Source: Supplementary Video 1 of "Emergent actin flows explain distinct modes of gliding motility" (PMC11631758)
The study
Toxoplasma is a single-celled parasite that moves by gliding, without cilia and without crawling-type shape changes. Gliding depends on actin filaments and myosin in a thin layer between the plasma membrane and an inner membrane complex. The authors combine live imaging of parasites with a mathematical model of how actin filaments move at the cell surface.

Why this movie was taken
It introduces gliding to readers unfamiliar with it. It is a single brightfield panel following one extracellular tachyzoite (the motile stage, released from its host cell). There is no fluorescent marker, so grey levels show only cell outline and focus. No drug treatment is mentioned; the exact strain, substrate and frame interval are not given for this movie. The printed clock is in min:s, from 00:00 to 04:16; the caption implies the recording skips some minutes, so follow the clock. Scale bar 5 µm.

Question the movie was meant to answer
How does one individual parasite move and orient itself over several minutes?

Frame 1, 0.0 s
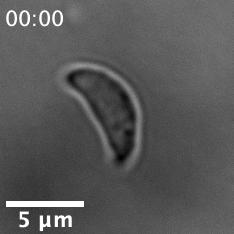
The tachyzoite is a self-contained gliding machine whose whole surface can act as the motor. Beneath its plasma membrane, myosin A is anchored to the inner membrane complex and pushes short actin filaments through a gap only tens of nanometres wide. In work on this and related parasites, those filaments couple to adhesins that are secreted at the apical tip and span the membrane, so driving actin rearward pulls the cell forward over whatever the adhesins grip. The inner membrane complex and the underlying microtubules hold the cell in a stiff, curved shape, so it must move without protrusions or cilia. On flat surfaces tachyzoites are known to glide in circles, glide helically or twirl upright on one end. This recording asks which of these one parasite does, and whether it keeps to one.

At the start the parasite lies on its side, with nearly its full crescent, about 6 µm long, in a single focal plane. One flank is convex and the other gently concave, as expected of the intact cortical skeleton. Both ends taper, so I can't yet say confidently which is apical. A single frame can't show whether the motor is engaged; its direction of travel should help settle polarity.

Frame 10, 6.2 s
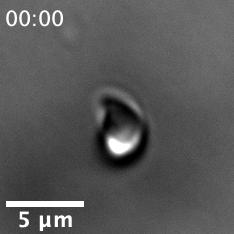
The tachyzoite tips from its side toward an upright posture, so its motor and adhesions are probably now acting against the substrate unevenly along the body. The cell first edges a little toward its lower end. That end then blurs and leaves the focal plane, while the opposite end stays sharper and is drawn 2 to 3 µm toward it. The outline shortens to a compact teardrop because the stiff crescent is pitching out of plane, not contracting. The intense spot is light refracted along the tilted body, not an organelle.

The travel direction tentatively makes the lower end apical. A plausible account is that its adhesions release while rearward actin flow keeps pulling at contacts farther back, levering the front upward, as in the known approach to twirling on the posterior end. Passive tipping after partial detachment remains possible, and no spin is visible yet. The printed clock still reads 00:00, so real speeds are uncertain.

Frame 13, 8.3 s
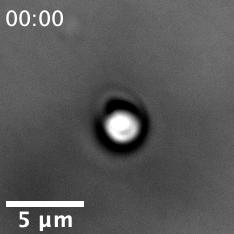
The tachyzoite nearly completes its rise and now stands almost on end, so its grip has probably narrowed from a whole flank to a small patch near one pole. The raised end swings back by about 0.7 µm over the opposite end, which shifts much less, as expected if that lower-lying pole is the anchored pivot. The teardrop shortens steadily from about 4.6 to 3.7 µm and becomes nearly round, with a central spot where the upright body acts as a small lens. The remaining dark shoulder shows that the cell is still slightly tilted.

The smooth, one-way rise fits sustained traction at the anchored end better than random jostling, though fluid flow or passive release can't be excluded. If the earlier polarity guess holds, the cell is on its posterior end, the posture known to precede twirling. The shoulder stays on the same side throughout, so the parasite has not visibly begun to spin.

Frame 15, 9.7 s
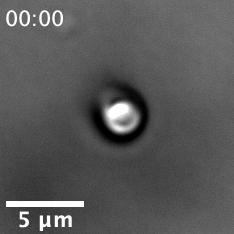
The tachyzoite does not settle upright here; its stiff body keeps swinging in the direction it was already rising and appears to tip just past vertical. The whole profile shifts about 0.6 µm toward the side where the supposedly anchored pole lay. The far edge there advances nearly 1 µm, so the outline lengthens again from about 3.7 to 4 µm. The compact dark shoulder spreads into a blurred, incomplete rim, as expected if part of the body on that side now lies out of focus.

This weakens my earlier fixed-pivot reading: the contact may be sliding, or the raised end may be passing over it. Actin-driven pulling at a small basal patch could produce such a lean, as could a loosely held cell wobbling in fluid. The internal refraction pattern becomes slightly oblique, but the gap in the rim stays on the same flank, so tilt explains it as well as axial rotation. Twirling is still not established.

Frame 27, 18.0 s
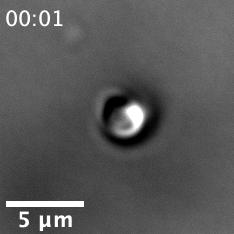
The tachyzoite holds its near-upright posture for roughly a third of a second, then its raised end comes back through vertical and over to the other side of its foot. Little changes at first. A dark cap then builds on one flank as the tilt shifts, and over about 0.15 to 0.2 s it slides round to the neighbouring flank, while the refracted bright lobe crosses to the opposite side and the blurred part of the body fades from one side and appears on another. The cell's centre moves about 1 µm, so it is probably still held at a small basal contact, though not rigidly.

The body turns gradually and in one sense here, so this is a real reorientation. Actin flow running obliquely past the contact would apply such a torque. A swing in lean through vertical explains it as well as a turn about the standing axis does, and a partial turn is not twirling.

The clock, first reaching 00:01 midway through this interval after 20 frames, implies about 0.05 s per frame. The earlier rise therefore took only about half a second, perhaps too fast for steady gliding alone and more like levering or release.

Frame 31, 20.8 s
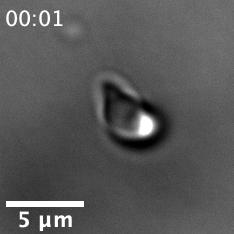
The tachyzoite leans back down with its bend now facing the other way, so lifting its end has flipped the crescent over. Its outline stretches from about 3.5 to 5 µm as the tilted body comes back into view. The blurred end reaches outward first and a notch opens along one flank, probably the concave side of the body. Taking that blurred end as the front, the notch lies to its left, whereas at the start of the movie the concave flank lay to its right. A tapered pole then sharpens and extends by nearly 1 µm, fastest at the end, while the blurred, strongly refracting end swings back and the notch almost straightens.

That straightening suggests the stiff body is rolling about its long axis as it tips, as oblique actin flow against the substrate could cause, though a change in tilt would also hide the curve. In other work, helically gliding tachyzoites lift the apical end and flip onto the other side in just this way (PMC3906025, PMC9839348), which favours an active flip and supports the tentative polarity. With both ends moving, the basal contact may be sliding or re-forming along the flank. The lean takes only about 0.2 s, so partial release or fluid drag may still contribute.

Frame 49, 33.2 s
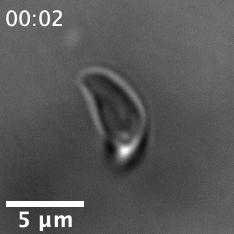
The tachyzoite lies down again and rolls about its long axis, returning almost to its starting crescent and so closing one complete lift, flip and roll cycle in about 2 s. It first drops onto its side, its outline growing from about 5 to 7 µm. At this stage the body looks nearly straight, and then its sharper end hooks over, one flank becomes convex and the other concave, with the concave side back where it began. Since the cortical skeleton is stiff, the bend was probably pointing along the line of sight and has been turned into view. This strengthens the earlier case for rolling over tilt alone.

The order matches the cycle of helical gliding in other work, in which the cell rolls about half a turn on the surface, lifts its apical end and flips back (PMC3906025). Here it yields almost no progress: the crescent settles with its centre only about 0.5 µm from where it started, so the contacts probably slipped or were too sparse to turn actin flow into thrust.

The crescent barely changes for about 0.4 s, then swings about 10° more upright; its concavity shallows and one end refracts more, perhaps the start of another lift. Passive settling could still contribute to the roll, but the ordered sequence makes a motor-driven cycle more likely and favours the lifted end as apical.

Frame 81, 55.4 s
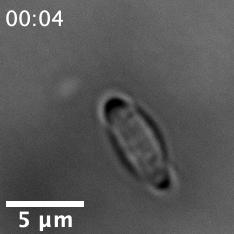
The tachyzoite starts a second cycle in the same order: it lifts, flips over, lands on a new heading and rolls. The lift hinted at earlier happens: the crescent pitches into a strongly refracting teardrop, and the opposite pole is drawn in a little over 2 µm. Within about 0.6 s it lies down again with its tapered end pointing outward and its concave flank again to the left of that end, as after the first flip.

Over the next second, the blunt end moves less than 0.5 µm while the tapered end swings about 2 µm, turning the body through 20 to 25°. The concave flank straightens and becomes slightly convex, and both ends take on similar defocused contrast, as expected if the stiff crescent has rolled until its bend lies along the line of sight. The recording breaks off before the bend returns to its starting side.

Repetition in the same order makes random jostling unlikely and supports the lifted, swinging end as apical, with the main contact near the posterior. Imaging of contacts in other work shows attachment shrinking to a posterior spot as the apical end twists off the surface (PMC9839348). Oblique actin flow past such a contact could drive both motions, but a free particle beyond the cell drifts about 3 µm in the direction of the swing, so fluid flow may help.

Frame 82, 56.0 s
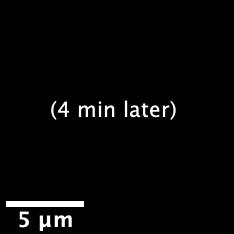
The parasite goes unobserved here: the recording skips about 4 minutes, so nothing can be said about its gliding, twirling or rest during that time. What came before is only about four seconds of behaviour, in which the tachyzoite lifted, tipped, rolled and pivoted repeatedly but made no sustained forward run.

The gap is long for this motor. Tachyzoites in other work glide at roughly a micrometre or more per second, enough to travel hundreds of micrometres in 4 minutes, and their actin filaments are short and turn over quickly. The actin layer and the surface contacts could therefore both have been reorganised by the time the cell reappears. If actin flow becomes more consistently directed along the body, I would expect steadier travel or rotation, but that is a prediction. My tentative polarity and posterior anchor should not be carried across the gap without fresh evidence.

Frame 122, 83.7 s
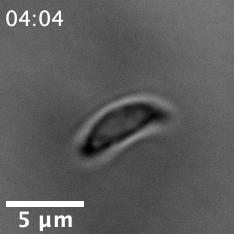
The tachyzoite reappears at 04:04 lying on its side, a posture that could let adhesins along much of one flank grip the substrate rather than those at one small pole. Its crescent is about 6 µm long, and the outline is dark and fairly even from tip to tip. Neither end has the strong refraction that marked lifting and tipping before the gap, so the body is probably nearly parallel to the surface. One flank is strongly convex and the other only shallowly concave, so the cortical skeleton still holds the cell's shape at least four minutes after release from its host cell.

In other work, tachyzoites lying on a flank either glide in circles or begin a helical cycle (PMC3906025), with rearward actin flow pulling along the curved contact. Whether that flow is now aligned along the body is a guess, since one still posture can't distinguish gliding from rest. Both ends taper, so polarity is open again, and the cell's travel during the gap can't be measured because the field may have been moved.

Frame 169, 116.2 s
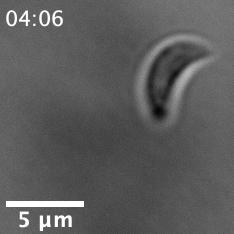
The tachyzoite now glides, and its path looks like one turn of a corkscrew. Its dense rear end follows the body through every posture, so the cell centre advances about 4.5 µm in roughly 2 s, close to a body length at a typical gliding speed. That steady lead makes the front end probably apical, and the rear is clearly no fixed anchor here.

The stiff crescent appears to roll about its long axis as it advances. Its bend first deepens toward one side, then the front lifts and refracts strongly, and the tip reappears blurred and hooked the opposite way. The body next looks straight, then regains its original curvature, on a heading turned about 25°.

This order matches helical gliding described in other work and argues against simple circling. Actin flow running rearward but obliquely past a shifting contact could supply both thrust and torque. Drift alone would not readily explain this coordinated advance and roll, although the actin itself is unseen and one cycle doesn't establish a sustained mode.

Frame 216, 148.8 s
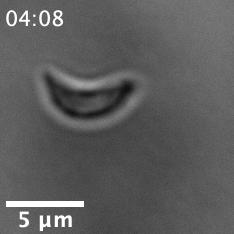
The tachyzoite completes a second corkscrew cycle, in the same order as the first, so it now looks like repeated helical gliding, with about 2 s per turn. The stiff crescent starts with its concave side to the right of its heading. The front then lifts and refracts strongly, comes down with the bend to the left, passes through a nearly straight profile as it rolls, and ends concave to the right again. A consistent order suggests that rolling keeps the same sense.

The cycle also steers the cell. While the front is raised and sweeping, the dense rear moves less than 1.5 µm and the heading swings through about 140°, against 25° last time. The cell then slides front-first by nearly 2 µm in under a second. Contact probably concentrates near the rear during the swing and spreads along the flank afterward, letting rearward actin flow produce thrust. My earlier claim that the rear is no anchor needs softening: it may serve as a temporary, slipping pivot. Supporting contacts can't be seen directly.

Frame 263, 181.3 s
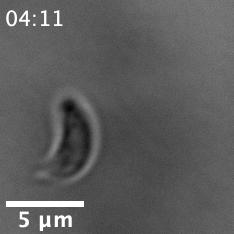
The tachyzoite completes a third corkscrew cycle in the same order, again taking roughly 2 to 3 s, so helical gliding is now its sustained mode, at least after the gap. The stiff crescent starts concave to the right of its heading. Its front lifts and refracts strongly, then comes down hooked to the left, and the bend returns to the right as the body rolls on. The heading turns about 75° to the left. The front tip is blurring again, probably the start of another lift.

Timing differs from the last cycle: the dense rear advances about 2.5 µm while the front rises, then slows as the front swings down. My earlier split, with pivoting while the front is raised and thrust afterward, was therefore too strict. Rearward actin flow probably keeps pulling through contacts farther back even when the front is free, while its oblique component rolls the cell. How far each lifted front swings before regaining contact may explain why steering varies while the roll repeats.

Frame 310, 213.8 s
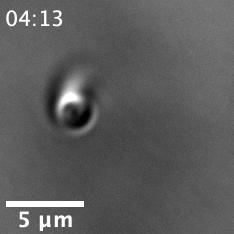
The tachyzoite stops corkscrewing forward, rises onto its rear end and begins to spin there, so its roll has come apart from its forward travel. It first repeats the familiar cycle: the front lifts, lands hooked to the left of its heading, passes through a straight profile and ends concave to the right. This time the left swing of roughly 120° is almost wholly reversed, and the dense rear shifts only about 1 µm. The crescent then pitches up into a nearly round profile within about 0.2 s. Its blurred, strongly refracting front sweeps clockwise in this view around the sharp base, passing its first bearing after about half a second and continuing into a second turn.

My note calling helical gliding the sustained mode was therefore premature. The tracked rear now provides fresh evidence for a posterior pivot, and this is twirling as described in other work, where the parasite stands on its posterior end and rotates clockwise (PMC3906025). Contacts near the rear are probably persisting while those farther forward fail to re-form, so oblique actin flow there gives torque with little net thrust. The start is continuous with a front lift like those of the earlier cycles, which suggests that the same torque is at work and that the missing step is the front's return to the surface.

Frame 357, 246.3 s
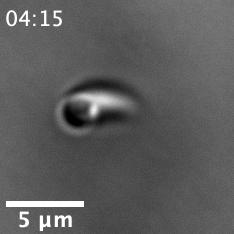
The tachyzoite keeps twirling: it stands on its posterior end and spins its leaning, stiff body around that foot, making a little over four turns in about 2.3 s. The raised apical end travels clockwise in this view, about 35° per frame on average, and each of the first turns takes about half a second. The same flank stays convex relative to the tip throughout and the concave flank leads, so this is rigid rotation. The sharp base moves less than about 0.5 µm, so almost all the motion is rotational.

This is also the sense in which the cell rolled while corkscrewing. There the bend went from the right, over the raised front, to the left and back beneath the body, which about the long axis is the same handedness whether the cell is viewed from above or below. One obliquely directed actin flow could therefore drive both modes, with contacts confined to the posterior pole supplying torque and little thrust.

Repeated turning in one sense about a fixed foot makes passive drag unlikely. Toward the end the body leans lower, its profile lengthens to about 5.5 µm and one turn slows to about 0.7 s, as expected if a more outstretched body meets more drag. The tip is still out of focus, so contact has not visibly spread along the flank.

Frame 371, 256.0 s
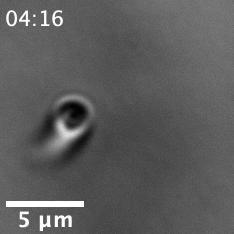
The tachyzoite keeps twirling on its posterior end, now completing about one and a third turns in roughly two-thirds of a second by the clock. The raised apical end keeps sweeping clockwise in this view, at about 0.5 s per turn, so it has regained the pace it had before it leaned low. Clockwise twirling is also usual in other work (PMC3906025), whereas parasites whose actin is over-stabilised by a drug have been reported to twirl counterclockwise (PMC5242020). The sense of rotation therefore fits normal, dynamic actin, though actin is unseen here.

The sharp base stays within about 0.5 µm, and the body keeps its hook while its lean shallows and deepens. It does not return to flank contact. A very small posterior contact could explain the speed: with little radius to travel around, modest oblique actin flow would turn the whole stiff body quickly.

The movie ends with one parasite having lain down, corkscrewed and twirled. A change in contacts and actin-flow pattern could account for this, but neither is visible.

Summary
The tachyzoite glides as a stiff crescent. In other work, myosin beneath its membrane drives actin rearward, and adhesins transmit that force to the substrate. From 00:00 to about 00:04 the cell went through one full cycle and most of a second: it lifted one end, flipped so that its bend faced the other way, and rolled back on the surface. The first cycle took about 2 s and left it almost where it began, so its contacts probably gave little thrust, although fluid drag may have contributed. About four minutes are unrecorded.

At 04:04 it lay on its flank. By about 04:06 it had advanced 4.5 µm while rolling, then repeated this corkscrew cycle every 1.5 to 2.5 s until about 04:12, each time lifting its front, landing on the opposite bend and rolling back. The front led consistently, so it was probably apical. Shortly before 04:13 the cell rose onto its posterior end and twirled until 04:16, clockwise in this view at roughly 0.5 s per turn. Oblique actin flow could supply thrust along a flank contact but mainly torque at a small posterior one.

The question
The movie answers this for one parasite over about 16 s of recording. It doesn't keep to a single mode: it makes lift, flip and roll cycles nearly on the spot early on (near-upright at 00:01, returned to its crescent at 00:02), glides helically later (flank posture at 04:08, with the cycles from 04:04 to about 04:12) and finally twirls upright (just before 04:13 to 04:16). Reorientation comes from rolling, lifting the front and pivoting on the rear, while the crescent stays stiff. The order of each cycle matches helical gliding described elsewhere (PMC3906025, PMC9839348).

The later modes and the switch between them are clear. The early cycles have the same order and pace as the later ones, but whether the motor alone drove them is less certain. The "4 min later" card leaves most of the period unseen, including continuous tracking of the cell. Actin flow and adhesion are invisible, so the cause of the switch remains open.

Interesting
1. Steering varies while the roll repeats. In successive cycles after the gap the raised front swept left by about 55°, 140° and 75°, and a fourth sweep of about 120° was almost wholly reversed. Where the lifted front regains contact may set direction. Moderate confidence from four cycles; test by tracking many cells in 3D with interference reflection imaging of contacts.

2. Twirling looks like the corkscrew roll with its forward travel removed. Both turn in the same sense about the long axis, and twirling begins from a front lift, but it turns about four times faster. The same motor may spin the body faster around a smaller contact. Moderate confidence in the shared sense and the speeds, low in the cause. Micropatterned adhesive spots of different sizes would test it.

3. The same cycle gives almost no progress at first and about a body length after the gap. Attachment might have improved, or actin flow become more coherent. Low confidence with one cell and possible early fluid flow. Continuous recording in still medium, with contact imaging, single-molecule actin imaging and drugs that alter actin turnover, could separate these.

